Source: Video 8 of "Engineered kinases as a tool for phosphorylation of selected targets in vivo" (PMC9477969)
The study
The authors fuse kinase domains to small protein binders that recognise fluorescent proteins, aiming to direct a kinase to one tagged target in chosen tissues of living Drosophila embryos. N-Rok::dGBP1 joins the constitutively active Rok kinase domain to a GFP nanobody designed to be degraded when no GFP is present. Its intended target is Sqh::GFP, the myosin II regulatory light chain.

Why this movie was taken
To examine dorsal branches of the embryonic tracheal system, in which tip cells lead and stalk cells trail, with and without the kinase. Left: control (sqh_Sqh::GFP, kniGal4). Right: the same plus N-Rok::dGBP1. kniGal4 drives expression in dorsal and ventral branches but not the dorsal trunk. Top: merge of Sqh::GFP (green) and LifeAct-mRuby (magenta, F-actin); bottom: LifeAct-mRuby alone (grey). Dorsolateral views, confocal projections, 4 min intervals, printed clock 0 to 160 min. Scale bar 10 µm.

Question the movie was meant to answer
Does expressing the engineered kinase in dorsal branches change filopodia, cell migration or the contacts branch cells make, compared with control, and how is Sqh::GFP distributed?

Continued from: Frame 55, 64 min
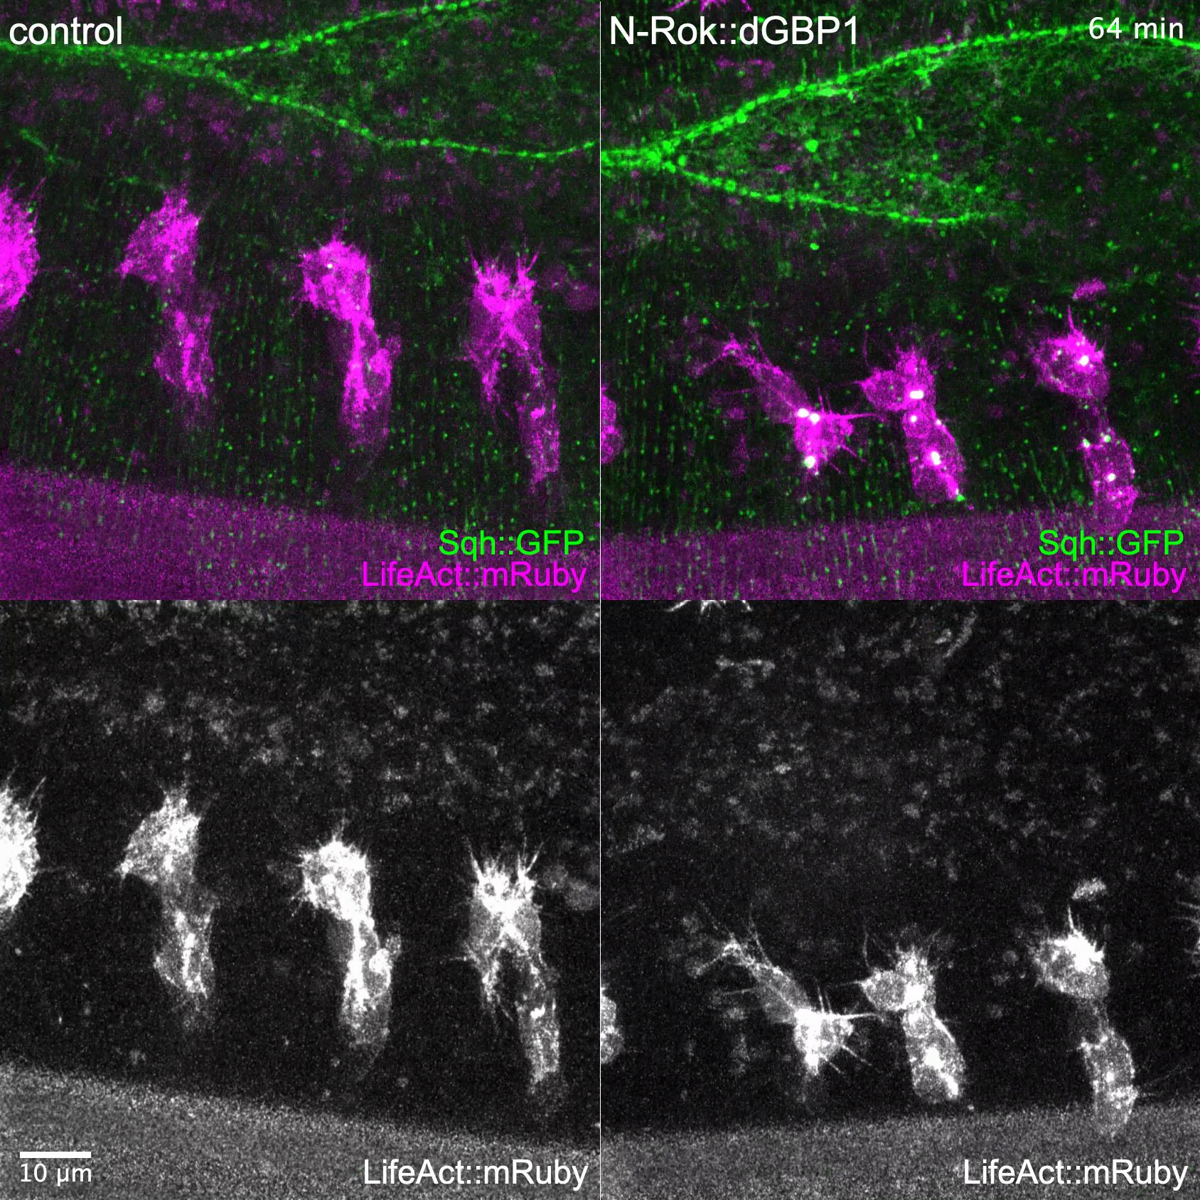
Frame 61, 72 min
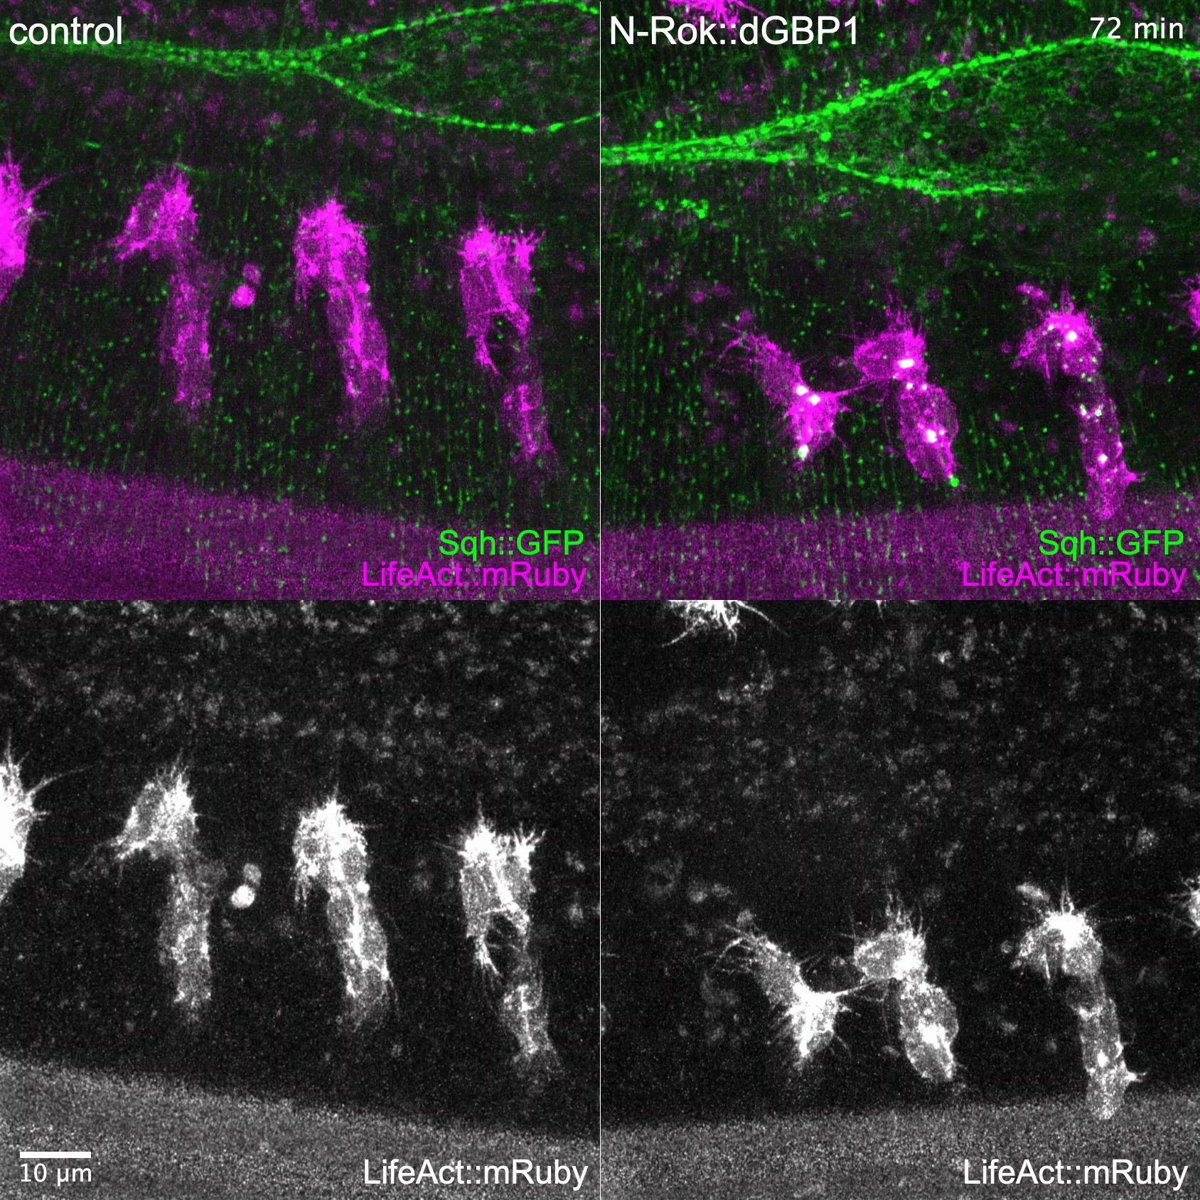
Control stalks are now slimming into even, tube-like columns behind their F-actin-rich tips, as expected when tip traction helps stalk cells rearrange, though intercalation itself can't be seen without junction markers. The third branch opens a gap between its stalk and a ventral arm ending in filopodia.

The kinase-expressing posterior branch also draws its neck into a slender stalk, with separate Sqh::GFP foci spaced along it, so elevated myosin assembly still permits elongation here. In the study's companion movie of the same kinase with α-catenin, such foci are beaded along the stalk's adherens junctions, so these probably also mark contacts between cells. The middle branch stays stouter, its rounded rear body set off from the protrusive tip by a waist. The link to the anterior group has survived another 8 min of tip movement and is now a short, straight strand, strengthening the case for adhesion, with tension possible but unmeasured.

A round LifeAct-positive body passes the second control branch, moving about 13 µm and then 9 µm anteriorly in successive 4 min steps, so it's probably a macrophage or debris it carries. Dorsal closure zips further in both embryos.

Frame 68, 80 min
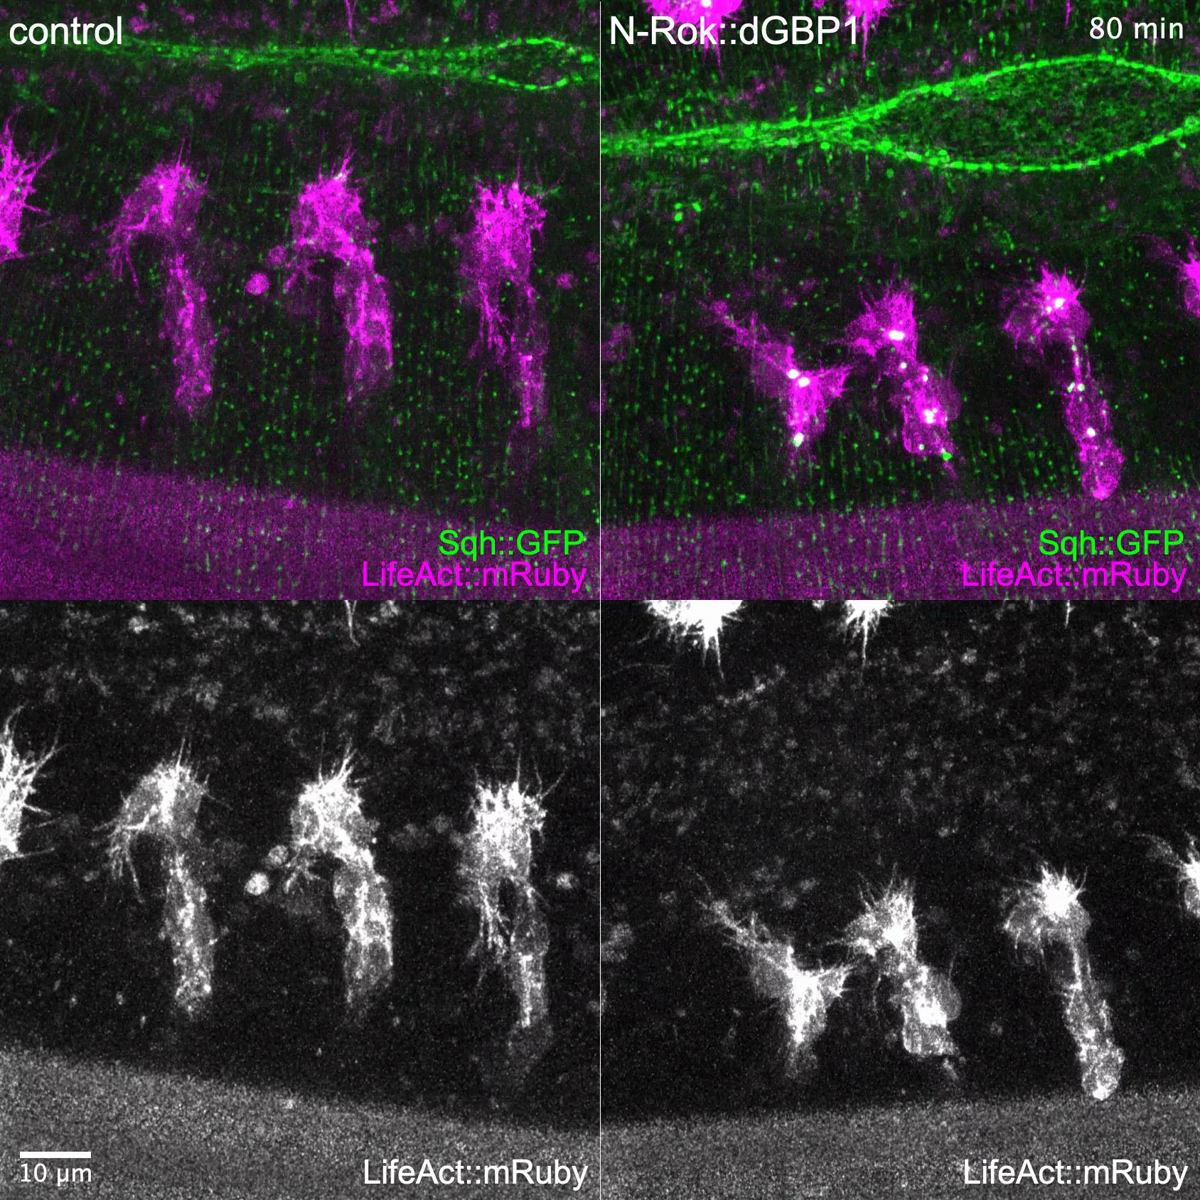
Control tips are now splitting their effort, one part probing dorsally while another arm turns ventrally. By 80 min three control branches carry these arms, with long filopodia reaching down or anteriorly beside a narrow stalk. In wild-type branches the fusion cell lies dorsalmost and reaches for the midline, while the terminal cell sits on the anterior side of the tip and sprouts ventrally [PMC5117212]. These arms match that position, so they are probably terminal cells, though no fate marker shows it. Divergent protrusion, which I linked to the kinase at 36 min, is therefore not kinase-specific.

In the kinase embryo, the straight link at 76 min is replaced by 80 min with a broader arm of the anterior group facing the middle tip. Filopodia still bridge the gap between them, so the contact is being remodelled rather than clearly lost. Sqh::GFP foci persist, including a row along the posterior branch's neck. Its tip and base both shift dorsally, so it gains little length.

Dorsal closure narrows sharply in controls. Filopodia-rich tips, probably contralateral branches, enter across the kinase embryo's midline.

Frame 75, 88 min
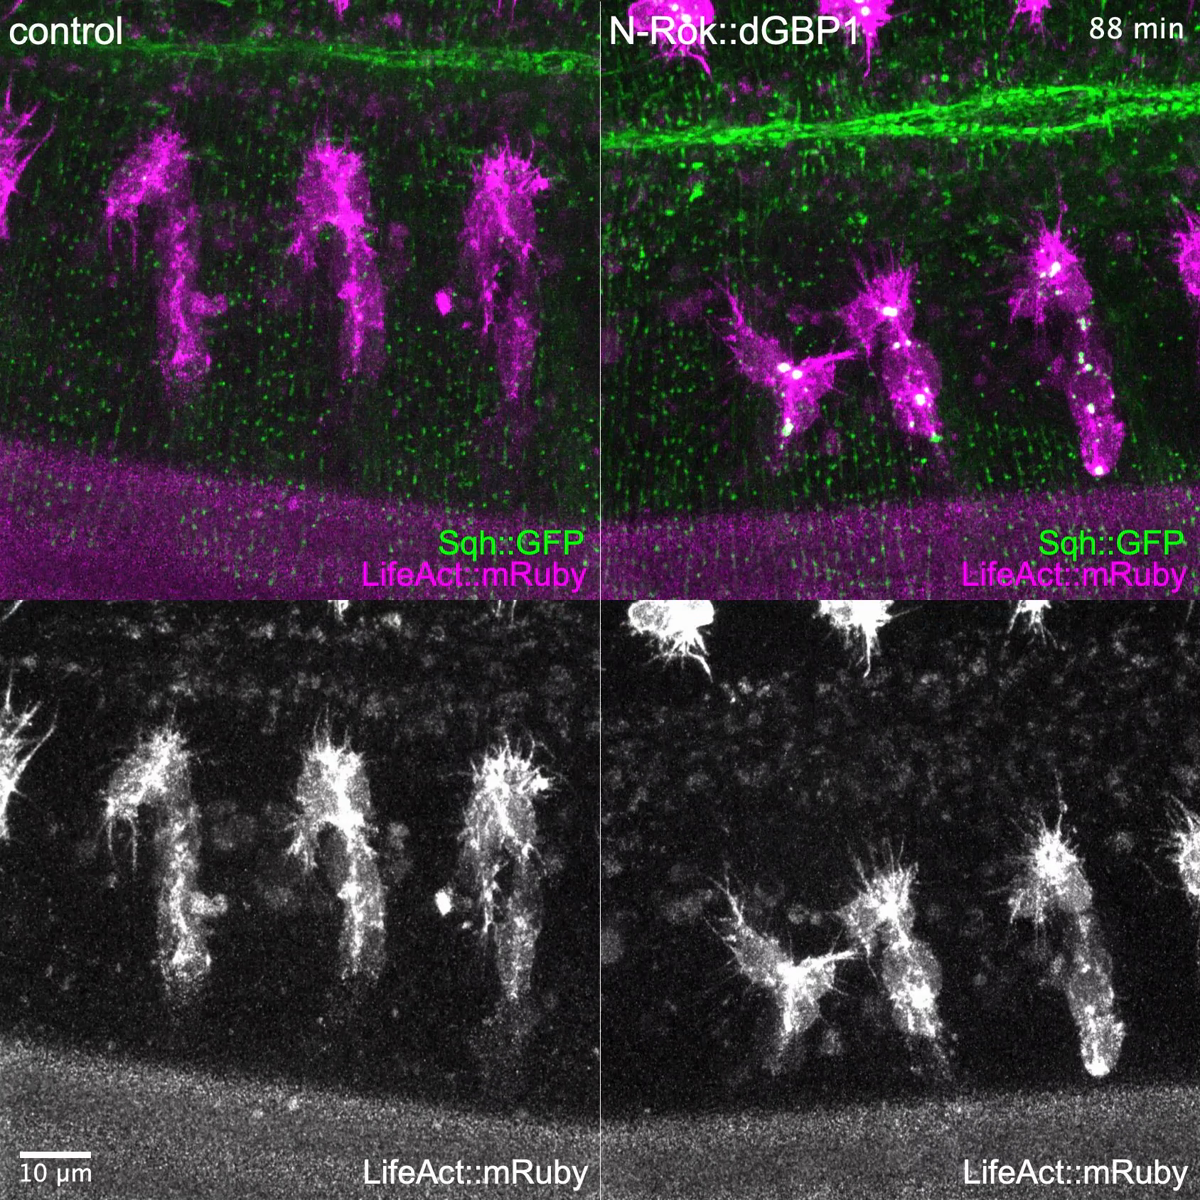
The kinase-expressing anterior group is rebuilding its reach toward the middle branch. Its broad arm narrows into a straight, F-actin-rich spike by 84 min, and by 88 min the spike ends at or very near the middle branch's neck. It starts beside the persistent Sqh::GFP foci, so myosin may be pulling the arm taut while actin bundles along it. This favours a contact that was loosened or remodelled rather than lost for good, though projection overlap remains possible.

The posterior kinase branch's tip advances several micrometres, but its base follows partway, so it lengthens only modestly. A Sqh::GFP/F-actin focus brightens at that base by 84 min and persists.

Control branches shift dorsally almost as units, still without such foci. Their tips gain several micrometres on the steady midline seam. In the kinase embryo, dorsal closure zips the amnioserosa opening nearly shut, so the flank epidermis may be carrying its branches dorsally. Raw tip displacement therefore cannot compare migration.

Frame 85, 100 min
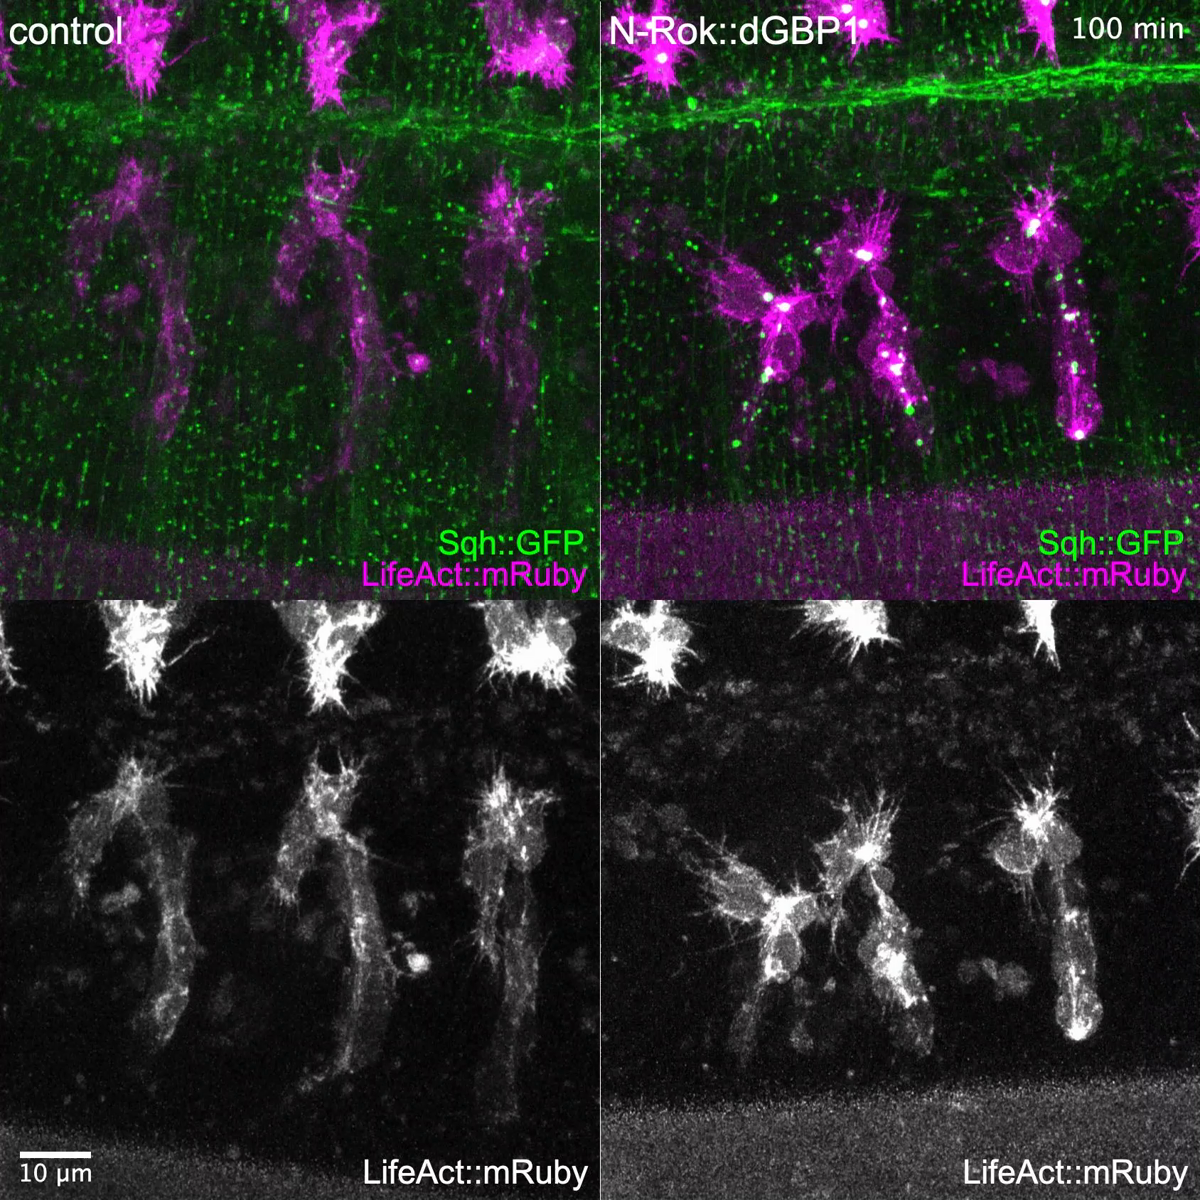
Control tips are closing on the dorsal midline and nearing their contralateral partners. Their gap to the Sqh::GFP seam roughly halves to about 5 µm. In other work, closure of the epidermis brings these tips to the midline [PMC5117212]. Here they gain on a seam that has already closed, so they either migrate further or ride on flank epidermis still shifting beneath it. Slender stalks stay continuous behind them. A focal or view change between 96 and 100 min dims these branches and exposes more stalk, so their apparent lengthening is partly optical.

In the kinase embryo, the epidermal edges finish meeting as one seam, and both the middle and posterior tips gain a few micrometres on it, to about 15 µm away. The middle tip now also extends a ventral, filopodia-bearing arm like the controls' probable terminal cells. A rounded, actin-rimmed body appears at its neck at 96 min, and by 100 min only a thin strand visibly joins tip to stalk beside a dimmer rounded lobe. Rounded lobes also flank the posterior tip. Excess myosin is probably rounding individual cells while traction thins the links between them, though blebbing or rearrangement could look similar. Sqh::GFP foci persist, and the anterior spike has shortened into a broader arm still abutting the middle tip.

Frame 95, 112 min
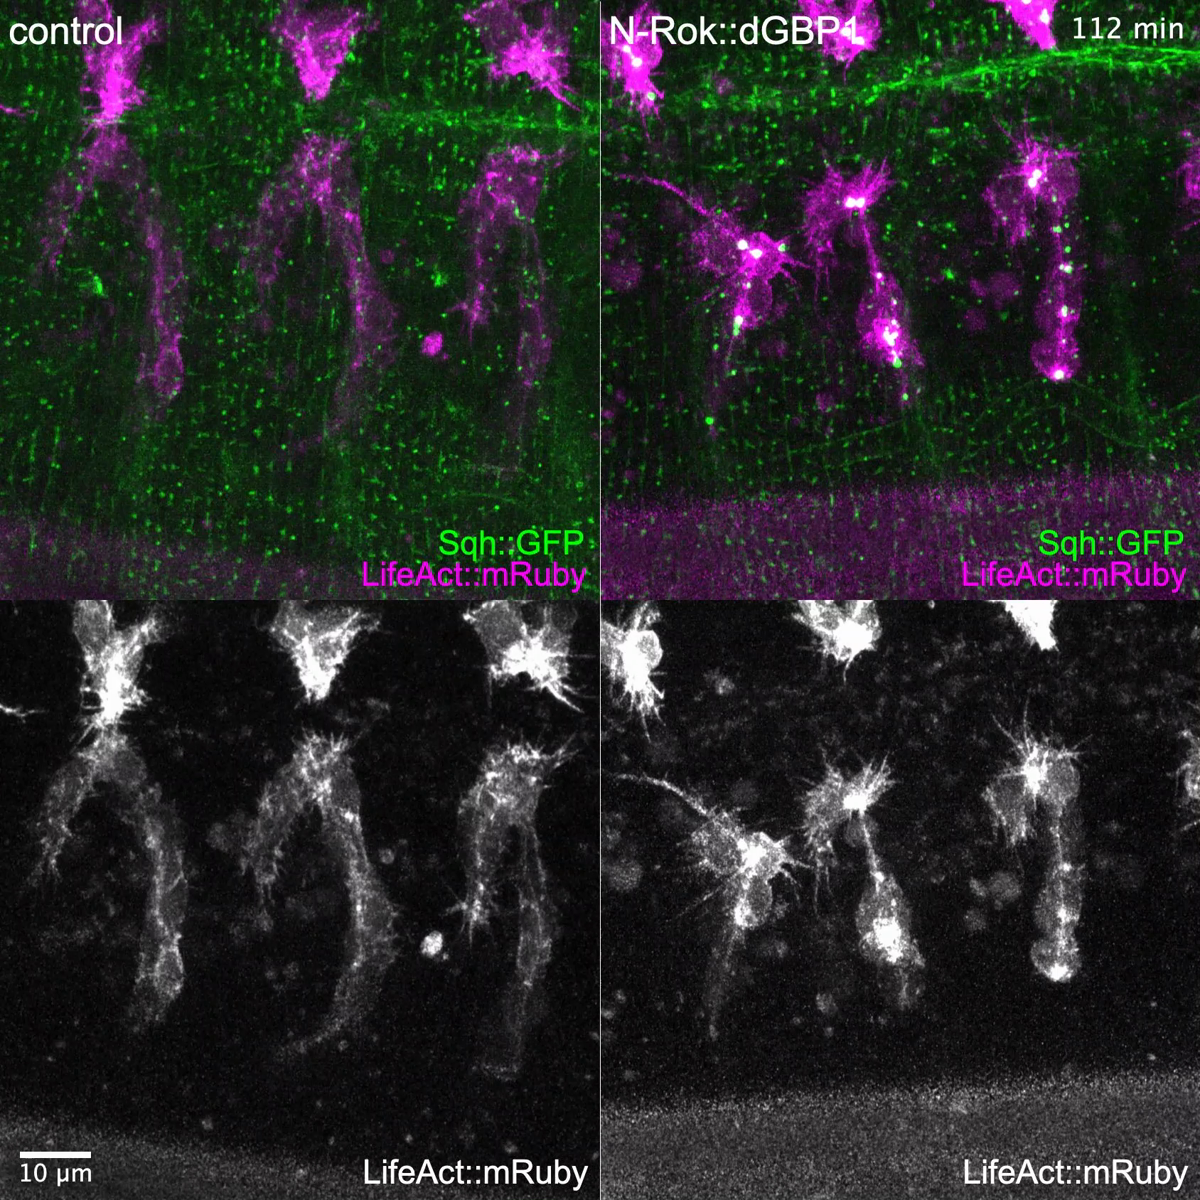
Control branches are starting to meet their partners across the midline. The first branch's tip joins its contralateral counterpart through a thin F-actin bridge at 108 min, and by 112 min the contact is broader. In wild type, fusion cells then build an E-cadherin junction and connect the lumens, but neither is marked here. The second branch closes to a few micrometres.

Kinase-expressing tips also advance, cutting their gap to the seam from roughly 15 to 11 µm, so excess myosin has not stopped migration, but none meets a partner. The anterior group's arm rounds up beside its Sqh::GFP foci by 104 min and a gap opens from the middle branch, so that lateral contact wasn't stable. The same group sends a long F-actin process dorsally and anteriorly. The middle tip remains tied to a compact, focus-filled stalk by a lengthening thin strand: tip traction probably stretches the link while stalk cells contract instead of forming an even tube. The posterior branch's base moves dorsally at least as far as its tip, so it doesn't lengthen.

